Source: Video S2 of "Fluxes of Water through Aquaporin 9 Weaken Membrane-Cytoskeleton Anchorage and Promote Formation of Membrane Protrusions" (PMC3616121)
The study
The authors use live imaging of cultured human HEK-293 cells overexpressing fluorescently tagged AQP9 to study how water channels and actin relate to membrane protrusions such as filopodia (thin finger-like projections) and blebs.

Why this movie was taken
To film the cells while mercury ions (Hg2+), used here as an AQP inhibitor, are added. The cells stably overexpress GFP-AQP9, shown in greyscale; brighter means more tagged AQP9, a membrane protein. There are two panels: left, 1 µM HgCl2; right, 10 µM HgCl2. Mercury is added during filming; the caption says white arrows mark the addition, and dose labels are printed in later frames. Live confocal imaging, 5 s between frames, 70 frames, printed clock 0 to 345 s. Scale bar 10 µm in each panel.

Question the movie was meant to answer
How do the filopodia at the cell edges behave before and after Hg2+ is added, and does this depend on the dose?

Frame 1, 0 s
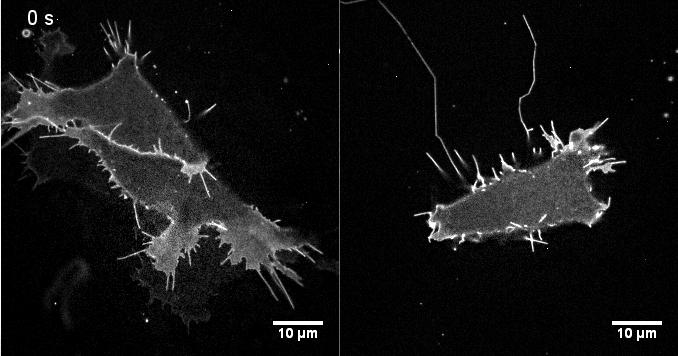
These HEK-293 cells are resting in their untreated state, and their edges carry many filopodia, each a narrow tube of plasma membrane normally held out by a bundle of parallel actin filaments. In other cells, filopodia lengthen when actin assembles at the tip and shorten when rearward flow and disassembly win. AQP9 is a membrane channel for water and small solutes such as glycerol; the authors' interest is whether water entering through it helps push membrane off the cortex and make room for actin to grow. Hg2+ blocks many aquaporins by binding cysteines, but it also attacks thiols on other proteins, so any response need not come from AQP9 alone.

GFP-AQP9 lines the cell margins and fills the filopodia along their length, with a weaker, even signal across the cell body, probably membrane close to the focal plane. The cells to receive 1 µM are spread and touching, with fans of straight filopodia at their corners; the lone cell to receive 10 µM has shorter, partly branched protrusions. Its very long, kinked threads are probably retraction fibres anchored to the substrate. Some filopodia fade toward their bases, probably because they leave the optical section. No blebs are evident, but one frame cannot show which filopodia are moving.

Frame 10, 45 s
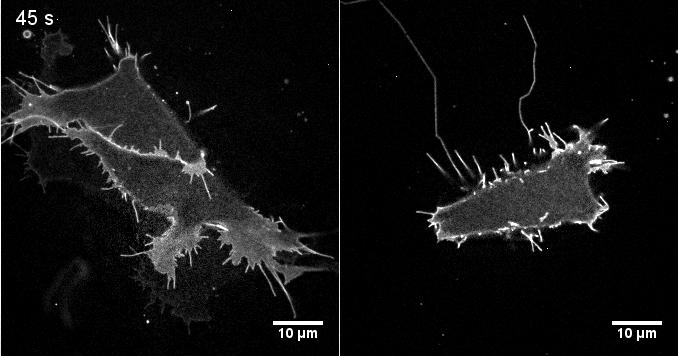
Before any visible sign of mercury addition, the cells are already remodelling their protrusions, which sets the baseline for both doses. In the spread cells, the fan at the lower corner is advancing: its longest filopodia gain roughly 2 µm in 45 s, a pace that actin assembly at the tips could sustain, while neighbouring ones change angle. The filopodia at the opposite apex swing and draw together into a tighter cluster, probably as their bases move in the cortex or they stick to one another.

The lone cell is less expansive. Its small sheet-like protrusion at the upper corner thins and folds into a curved, ragged remnant, suggesting local retraction or ruffling out of the focal plane, and broad-based spikes along its upper edge resolve into separate rods. The long kinked threads stay fixed, supporting substrate-anchored retraction fibres. GFP-AQP9 remains along filopodia and margins, with no blebs. The two cells thus start with different activity, which matters when comparing doses.

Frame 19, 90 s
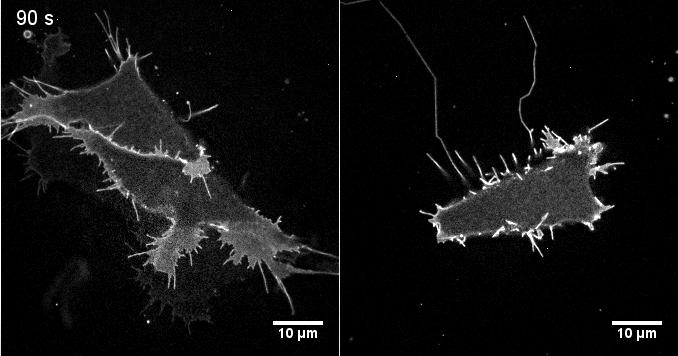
Both sets of cells are still cycling through protrusion and retraction, with no arrow or dose label yet, so this extends the baseline. In the spread cells, activity has shifted between sites. The apical filopodia that had drawn together now splay apart and reach about 2 µm further, so any sticking between them was brief. The longest filopodia of the lower fan have stalled or slightly shortened, probably because retrograde flow now balances tip assembly.

The lone cell is more active than it first seemed. At its upper corner, the curved remnant gradually breaks up into short rods and small membrane loops, probably ruffle edges cut by the optical section, though tiny blebs cannot be excluded. Beside it, membrane fills in between neighbouring filopodia, suggesting branched actin is pushing a small sheet between the bundles. The folded lower corner opens into outward spikes, and short filopodia appear along the nearby edge. The cell body keeps its outline, so remodelling is confined to the margins.

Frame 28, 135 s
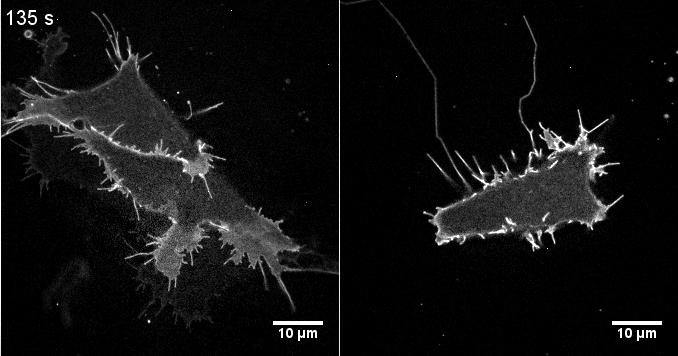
The cells continue to turn over their filopodia with no clear arrow or dose label yet, so this still reads as baseline. The lone cell is the more active: by 100 s its upper corner carries a new upright filopodium about 5 µm long, which then holds its length. Gaining 5 µm in roughly 10 s exceeds usual filopodial growth rates, so an existing filopodium probably swung into the optical section. The loops around it shrink into a compact, spiky base; none enlarged into a bleb, which favours ruffle edges. The lower right corner extends a filopodium by about 2 µm while the longest on the lower edge shortens similarly, so growth and retraction are set locally.

In the spread cells, the clearest growth is at the small lobe on the cell-cell border: a short stub on its free side lengthens by about 3 µm over the 45 s, steadily enough for actin assembly at its tip, while the lobe itself draws in between its spikes. The longest apical and lower filopodia change little. The slit between the two cells near the left end of the border, crossed by fine strands since the start, loses strands and rounds up, probably as one cell pulls back locally from its neighbour.

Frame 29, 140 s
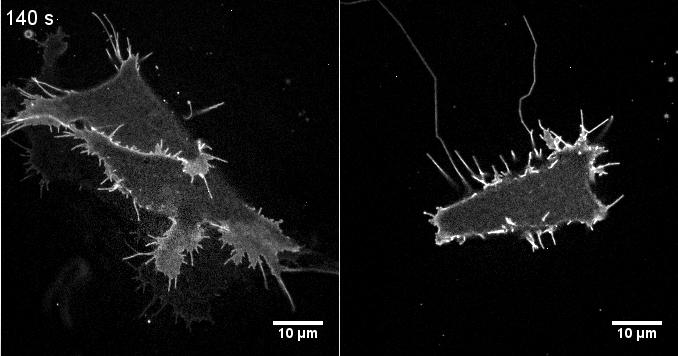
The cells are still turning over filopodia without a collective response, and neither an arrow nor a dose label is visible. The cell bodies hold their outlines, no blebs form, and the longest filopodia of the spread cells keep nearly the same length, as expected over only 5 s.

The clearest change is at the upper corner of the lone cell. Beside the oblique filopodium, a blurred tip already faintly visible at 135 s brightens while a dim shaft appears behind it. Because the tip stays in place, this is probably an existing filopodium tilting toward the optical section, not one growing from the cell edge. The upright filopodium swings its tip by about half a micron around a fixed base, which fits the earlier view that it entered focus by pivoting. Such motion could come from shifts in its cortical anchorage or passive bending, so newly visible filopodia here cannot be counted as actin-driven growth. One short spike on the lower edge sharpens, too slightly to separate growth from focus.

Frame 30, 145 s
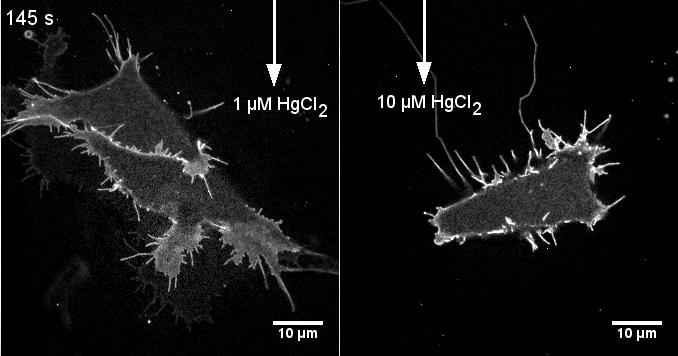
Mercury now reaches the bath: the arrows and dose labels appear at 145 s, ending the baseline for both doses. Neither set of cells shows a collective response yet. Their bodies keep their outlines, the longest filopodia hold nearly the same length, and no blebs form. Five seconds may be too short for Hg2+ to mix, reach the cells and bind cysteines. Even if some AQP9 were already blocked, the actin bundles could hold existing filopodia out without further water entry.

Local changes continue. At the upper corner of the lone cell, the ragged membrane rounds into a small loop, probably a ruffle edge, and the upright filopodium pivots slightly. In the spread cells, more membrane becomes visible around the trailing process at the lower end, while dim neighbouring cells also change in clarity. A slight focus shift as solution is added is likelier than sudden growth, so these are not yet evidence of a mercury effect.

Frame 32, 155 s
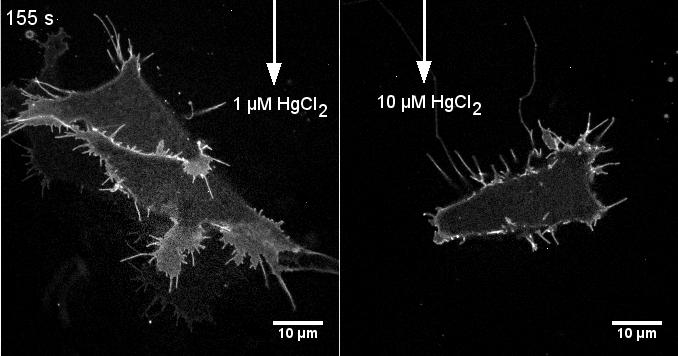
The cell given 10 µM Hg2+ now loses GFP-AQP9 fluorescence, by about 40% within 10 s, while its filopodia stay extended. The signal falls together in the cell body, margins, filopodia and distant retraction fibres, yet the outlines remain sharp. A loss this fast and widespread does not look like endocytosis of AQP9, and no new internal puncta accumulate. Adding solution can shift focus: in the authors' companion movie, buffer alone dims the body of another cell by about half but its bright margins only by 10-15%. Focus could therefore explain much of the dimmer body here, but less easily the equally strong loss at sharp margins, where Hg2+ may be quenching GFP or lowering the pH around it. The dimming may show that mercury has arrived, but it does not measure channel block or loss of AQP9. The 1 µM cells show no comparable sustained dimming.

Protrusion is not yet collectively altered at either dose. In the 1 µM cells the growing filopodium on the border lobe advances another half micron or so. At the upper corner of the lone cell, two oblique filopodia become distinct as their tips part by about 1 µm, probably by pivoting as before. Most others hold their length, and no blebs appear, so the existing actin bundles probably remain intact.

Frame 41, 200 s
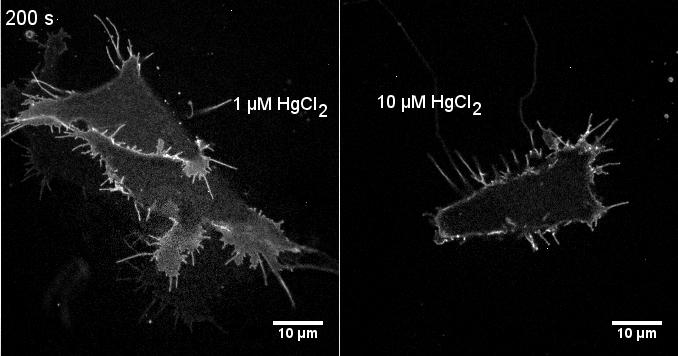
Remodelling now drops sharply at both doses, within about 30 s of mercury addition. In the cell given 10 µM Hg2+, most filopodia hold nearly the same length and angle over these 45 s, and change along its edge falls to about a third of baseline. In the bright 1 µM cells it falls to about a quarter. Their border-lobe filopodium shows the moment of arrest: it gains a further 1.5 µm or so, then stops by about 180 s and holds its length. If Hg2+ had stopped only tip assembly, continuing retrograde flow should shorten filopodia, so growth and retraction have probably both slowed. Reduced water entry through AQP9 could contribute, but so could thiol damage to actin regulators or myosin, or disturbance from adding solution. The GFP-AQP9 signal stays low at 10 µM.

Not every cell in the 1 µM dish stops. From the dim neighbour lying beneath the spread cells, one filopodium starts to extend at about 155 s and gains roughly 2.5 µm by 200 s, its tip advancing steadily from a fixed root. It is therefore probably growing rather than drifting into focus. The rounded opening at the border widens slightly. Neither dose produces clear blebs.

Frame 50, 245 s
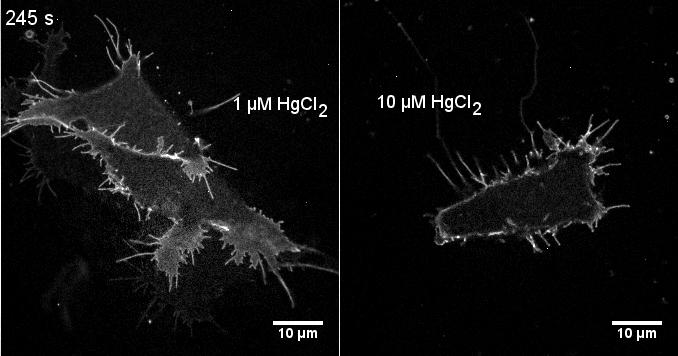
The bright 1 µM cells stay as quiet as they became just after addition, with no further slowing in this interval. Over 45 s, their apical, border-lobe and long lower filopodia keep nearly the same length. Small changes continue: the rounded opening at the border widens a little, and short filopodia on the lower cell's left edge become more compact.

Two dim neighbours in the same dish behave differently. The one beneath the spread cells keeps extending its filopodium, and a filopodium of the dim cell to the left lengthens by nearly 2 µm. Both tips advance steadily at roughly 2-3 µm per minute. Because 1 µM Hg2+ has not stopped actin-driven growth here, a general block of assembly is unlikely at this dose. Dimmer cells probably carry less GFP-AQP9, though they could also lie partly out of the optical section.

The 10 µM cell keeps almost every filopodium in place, with only slight bending at the right corner, so its bundles have become stable rather than collapsing. Blocking AQP9 water flow could limit protrusion, but the lack of retraction also fits broader thiol damage to actin or myosin regulation. Its GFP-AQP9 stays dim. Bright particles begin drifting through this bath at about 235-245 s, possibly membrane fragments or debris. Neither dose produces clear blebs.

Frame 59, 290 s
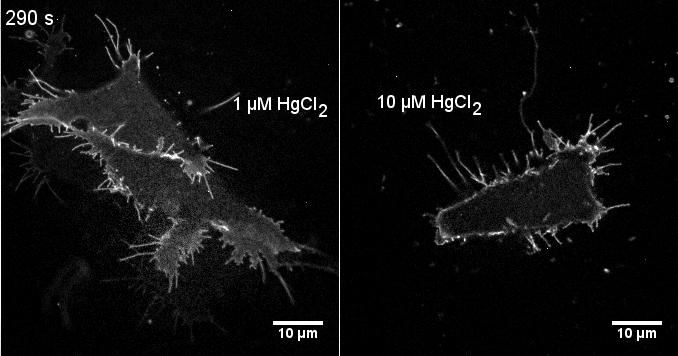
The cell given 10 µM Hg2+ loses one of its long retraction fibres in steps, while its actin-supported edge stays nearly still. The outermost stretch of the left fibre disappears between 270 and 275 s, up to a kink. The next stretch breaks up between 280 and 290 s and leaves a pair of small beads fixed at the kink, probably membrane still stuck to the substrate. The stretch nearest the cell remains, and beyond a second kink its end now slants away at a new angle. Beads left at an anchorage suggest breakage between adhesion points rather than gradual actin disassembly or simple loss of focus. With one event, mercury cannot be named as the cause. The bright bead on the other long fibre may be swollen membrane or one of the particles drifting through this bath. Most filopodia keep their length and place.

The bright 1 µM cells also stay quiet: border-lobe filopodia hardly change, while those at the left end pivot slightly. The longest lower filopodium looks slightly shorter, but the trailing process fades too, so focus drift is likely. The two dim neighbours continue extending their filopodia, each by roughly another 1.5-2 µm. Their actin therefore still assembles in 1 µM Hg2+. Neither dose produces clear blebs.

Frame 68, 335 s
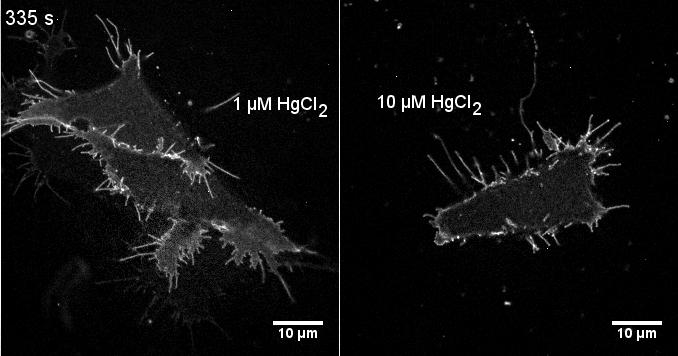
About 190 s after addition, the edges of the bright cells at both doses are still nearly static, and their filopodia persist. In the 1 µM cells, the long border-lobe filopodium pivots from about 305 s, sweeping its tip by 1-2 µm toward the neighbouring cell, fastest up to 320 s. It also lengthens by nearly 1 µm, so a little tip assembly may resume, unless the shaft is tilting into the optical section. The apical and longest lower filopodia barely change. The dim neighbours' filopodia gain about another micron each, so growth there continues, though more slowly.

In the 10 µM cell, the remnant of the left fibre keeps a fixed bend near its end, while the last 3 µm or so beyond it swings from side to side and by 335 s folds against the bend. This end is probably free in the medium after losing its distal attachment; its changing apparent length reflects its angle, with no sign that the shaft recoils. The other long fibre becomes beaded at its far end, perhaps membrane pearling as local support fails. The bead noted at 290 s was gone by 300 s, so it was probably a passing particle. GFP-AQP9 remains well below its starting level, though it has recovered by about a fifth since its minimum, perhaps partly through focus. Neither dose produces clear blebs.

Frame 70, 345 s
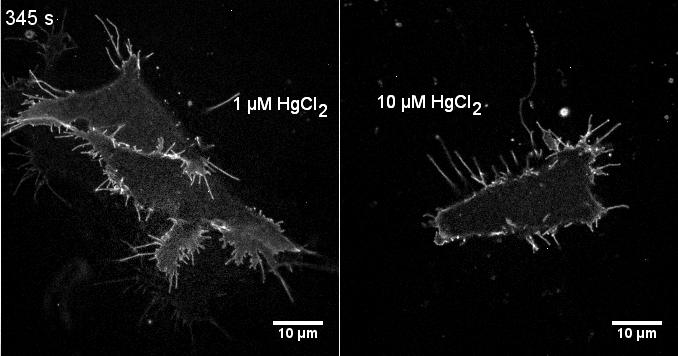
The bright cells end the movie as they were: filopodia extended but hardly growing or retracting, 200 s after Hg2+. In the 1 µM cells, the border-lobe filopodium creeps only slightly further round, and the apical and lower filopodia keep their lengths. The dim neighbours now carry the long filopodia they grew after mercury was added.

In the 10 µM cell, the end of the left fibre remnant still moves. It opens into a hook about 2 µm long at 340 s, then appears as a bright spot at the bend by 345 s while its shaft stays put. The end is therefore probably free and bending passively in the medium, which supports lost distal attachment. The bright round body that appears beside the cell by 345 s is probably another drifting particle, not a bleb.

Overall, mercury is followed within about 30 s by stalled edges in the bright cells at both doses, more completely at 10 µM. That fits AQP9-dependent protrusion, and continued growth in dimmer cells at 1 µM could fit it too, but the movie cannot separate channel block from general thiol damage or handling. One field per dose keeps the dose effect tentative.

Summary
Filopodia are membrane tubes held out by actin bundles; tip assembly lengthens them, while retrograde flow and disassembly shorten them. The paper's idea is that water entering through AQP9 helps lift membrane and make room for actin. From 0 to 140 s, both sets of HEK-293 cells remodelled their edges: filopodia extended, retracted, splayed and pivoted, and the lone cell's ruffles resolved into spikes. Mercury arrived at 145 s. By 155 s the 10 µM cell had lost about 40% of its GFP-AQP9 fluorescence. Edge remodelling then fell at both doses together, within about 30 s: a filopodium growing on the 1 µM cells' border lobe stopped by about 180 s, and most filopodia at 10 µM became fixed. Filopodia persisted to 345 s without clear blebs, so growth and retraction had probably both slowed. Two dim neighbours in the 1 µM dish instead kept extending filopodia by several microns. At 10 µM one long retraction fibre broke in two steps from about 270 s, leaving its end swinging free.

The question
Partly answered. Before Hg²⁺, filopodia changed length, angle and number. Afterwards edge change over 40 s fell to about a fifth of baseline in the bright 1 µM cells and about a tenth at 10 µM. The timing was similar, so dose shows in how complete the arrest is and in the loss of fluorescence, not in its delay. This is tentative: there is one field per dose, the cells differed beforehand, and focus shifted at addition. There is no matched vehicle, washout or AQP9-free control. In the authors' separate buffer movie, change at the edges also fell several-fold between the recordings before and 10 min after PBS, although filopodia still formed, so part of the slowing may not be mercury. AQP9 does carry a mercurial-sensitive cysteine in its selectivity filter (PMC10340331), but the movie cannot show that AQP9 block, rather than general thiol damage, caused the stalling.

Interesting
1. Two dim cells in the 1 µM field extend filopodia after addition, one by about 7 µm from 155 s and one by about 5 µm from 200 s, while bright cells nearby are arrested. The tips advance steadily at roughly 2 µm per minute from fixed roots, so growth is likelier than focus drift. Perhaps low expressers depend less on AQP9, or are less affected. I am confident of the growth, not of the reason. Collect z-stacks with a membrane dye and relate filopodial growth to each cell's GFP-AQP9 level.

2. GFP-AQP9 dims across the whole 10 µM cell within 10-20 s, without visible internalisation, and recovers only partly. Buffer alone dims a cell body by half in a companion movie, probably through focus, but hardly its margins; here the margins dim by half. Hg²⁺ may quench GFP or acidify the cytosol. Test cytosolic and membrane-tethered GFP, a pH sensor, a focus lock, and a reducing agent for reversal.

3. The 10 µM cell's filopodia freeze rather than collapse, so mercury may halt retrograde flow and disassembly as well as assembly. I am moderately sure of the freeze, less of the mechanism. Track actin speckles and photobleached LifeAct in filopodia, comparing Hg²⁺ with myosin inhibition, with buffer, and with Hg²⁺ on cells lacking AQP9.

